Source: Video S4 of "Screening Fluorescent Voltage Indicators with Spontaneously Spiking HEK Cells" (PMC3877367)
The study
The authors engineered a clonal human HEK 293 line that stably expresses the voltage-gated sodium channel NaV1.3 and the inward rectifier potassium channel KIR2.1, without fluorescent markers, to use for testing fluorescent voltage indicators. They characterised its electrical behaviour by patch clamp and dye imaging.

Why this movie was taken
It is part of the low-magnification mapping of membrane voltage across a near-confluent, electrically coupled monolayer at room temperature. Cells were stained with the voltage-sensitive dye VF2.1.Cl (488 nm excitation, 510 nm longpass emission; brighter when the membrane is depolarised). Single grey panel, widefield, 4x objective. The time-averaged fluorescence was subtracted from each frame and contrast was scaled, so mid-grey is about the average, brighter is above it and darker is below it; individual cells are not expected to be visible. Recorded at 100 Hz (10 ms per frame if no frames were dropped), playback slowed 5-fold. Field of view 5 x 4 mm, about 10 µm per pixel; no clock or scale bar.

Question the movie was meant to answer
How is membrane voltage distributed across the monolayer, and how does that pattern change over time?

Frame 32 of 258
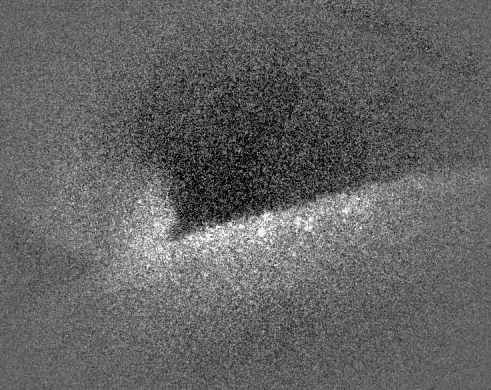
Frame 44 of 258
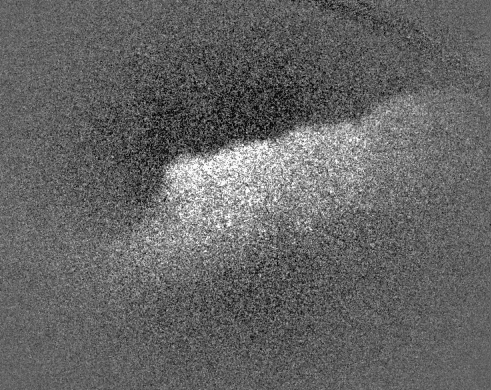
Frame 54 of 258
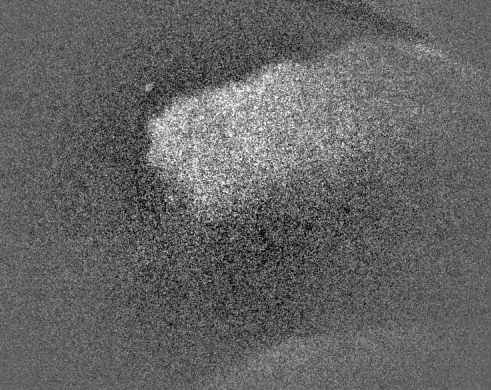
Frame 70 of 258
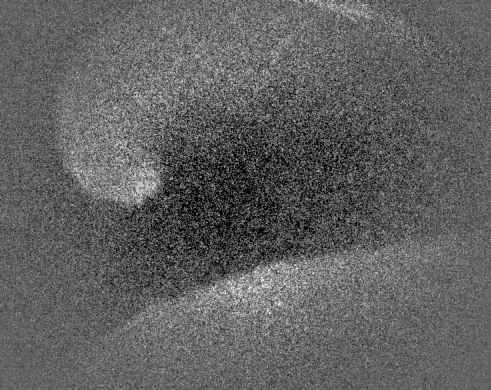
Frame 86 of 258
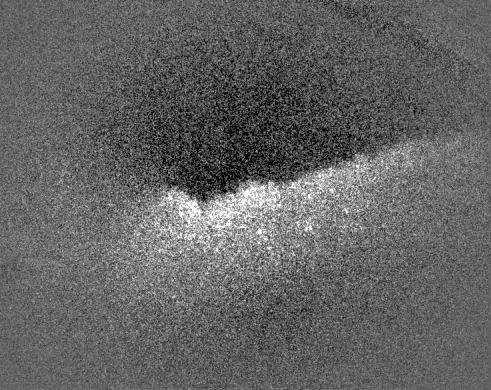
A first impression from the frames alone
The circuit around the core is never completed without the incoming wave, so self-sustained re-entry is not proven. Seen: at every pass (frames 30-32, 81, 126-133, 177-180, 228) the rising front is already at or very near the arm's lower edge when the arm's inner part crosses beneath the core. The arm alone recruits only a short stretch before the fronts fuse, and the rising front would have reached those cells within a few tens of ms anyway. My notes counted five completed circuits. The sequence of firing does go round, but cause and sequence are not separated. Inference: two systems fit. One is an independent rotor pinned at the core that happens to share the period. The other is a wave train from outside that ends at the core each cycle, sends an arm round the end, and would leave no rotation if the train stopped. This changes the central reading of the movie.

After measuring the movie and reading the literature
Spiral closes its inner loop before wave arrives
In this sheet of electrically active cells the incoming wave runs into the spiral on every turn. In all five turns recorded, though, the spiral's own arm reaches the cells right beside its centre first and closes a small loop, although nobody stopped the incoming wave to see whether the spiral would carry on.

The test that would settle this, stopping the incoming train, was not done and cannot be done on this file. In that strict sense the first reader is right: self-sustained rotation is not proven by Video S4. The stronger claim, that the circuit is never completed without the train, is not borne out.

In 5 of 5 turns the arm and the rising front meet and fuse below the core, and cells more than about 0.35 mm to its right are fed by the train. That part of the observation holds, and the source legend already describes a plane wave and a spiral colliding and annihilating.

Close to the core the order is different. The core is a short line of block, about 0.3 mm long. The arm turns round its lower end at about 0.55 cm/s, as fast as the train. Against the train's plane front extrapolated in each cycle, the arm is ahead in 5 of 5 turns: by 50-85 ms just below the core and by 17-34 ms slightly farther right, with 2 ms at control points in train territory. Tracing activation backwards from cells beside the core leads round it, not to the train, in 5 of 5 unaveraged turns. In made-up maps where the train reaches the lower pivot first, the same tracing finds essentially no self-fed cells, so the method can return the opposite answer. The same cell line also turns a spiral with no train in S2.

Some measurements count against a comfortable rotor. The self-fed zone shrinks, its right edge moving from x=200 to x=190 over the five turns; the lead at (170,200) falls from 66 to 43 ms and the collision line creeps towards the core. The train may be slightly faster and gaining, as models of overdriven spirals describe, but five turns are too few, and core drift would look similar. Two tests turned out not to separate the accounts: rotation index, which 'near-complete' loops also carry, and steady timing round circles, which some train-driven synthetic fields also pass.

My reading, at about 80%, is a rotor that closes its own inner loop while the train owns the outer field; about 10% goes to a spiral that depends on the train. Seen: order of firing, lead and tracing, in five turns of one movie. Untested: persistence, electrical help from the approaching front, and the nature of the block line. The nearest opened paper is PMC12575307, which already distinguishes complete from near-complete loops. What is left as new is only the measurement in this movie.

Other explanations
(1) The train supplies each turn and rotation would stop with it: about 10%. For: equal period; fusion in 5 of 5; cells beyond x of about 200 train-fed; shrinking self-fed zone. Against: lead positive in 5 of 5, closed inner tracing in 5 of 5, negative control, S2.

(2) A real rotor being slowly overdriven by the train: compatible with the best explanation, about 50% as its refinement. For: arm regions slip +0.14 to +0.23 frame/cycle, train -0.02 to 0.00; collision line moves towards the arm 0.5-1 px/cycle; zone shrinks. Against: five cycles only; trend not monotonic in the arm-lower region; slow core drift could do the same.

(3) The train comes from a counter-rotating partner outside the field: cannot tell. The front is near-planar, heading up and slightly left.

(4) Display, averaging or bleaching artefact: about 1%. Present in single unaveraged cycles.

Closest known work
Nearest: PMC12575307 (passages opened): classes rotation as complete or 'near-complete' (earlier called passive or bystander), both with non-zero index. Same: the question raised here. Differs: anatomical ventricular tachycardia.
PMC13705599 (passages opened): phase index round block lines; false rotors; near-complete rotation. Differs: heart models and data.
PMC8007783 (passages opened): a completed circuit is reentry, an uncompleted one is driven; faster outside waves collide progressively closer to a slower circuit. Differs: computer model.
PMC7691998 (passages opened): a train faster than a spiral pushes it away. Same as the possible slow gain seen here. Differs: simulation.
PMC3877367 (source, opened).
Seen only as openings: PMC13686894, PMC12665521.
Left as new: only the measured lead, self-fed zone size and its shrinkage in this one HEK movie; no new principle.

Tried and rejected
Winding number and steady circular timing as proof of completeness: rejected (train-driven synthetic fields can pass both). My earlier statement that rotation is complete to 0.6 mm is withdrawn; the self-fed zone reaches about 0.2-0.35 mm right of the core.
First synthetic control: invalid, its path criterion (x<150) missed arms hugging the block line; replaced in a check.
Barkley simulation: tracking faulty; a check gave an edge 'collision' even with no train, so not used.
Equal or unequal period as proof: five cycles too few.
Collision fit at x=180 failed; replaced by the row-wise meeting point. There, rows 215-220 scatter more (x=186-216) than rows 195-210.
Core drift not quantified.

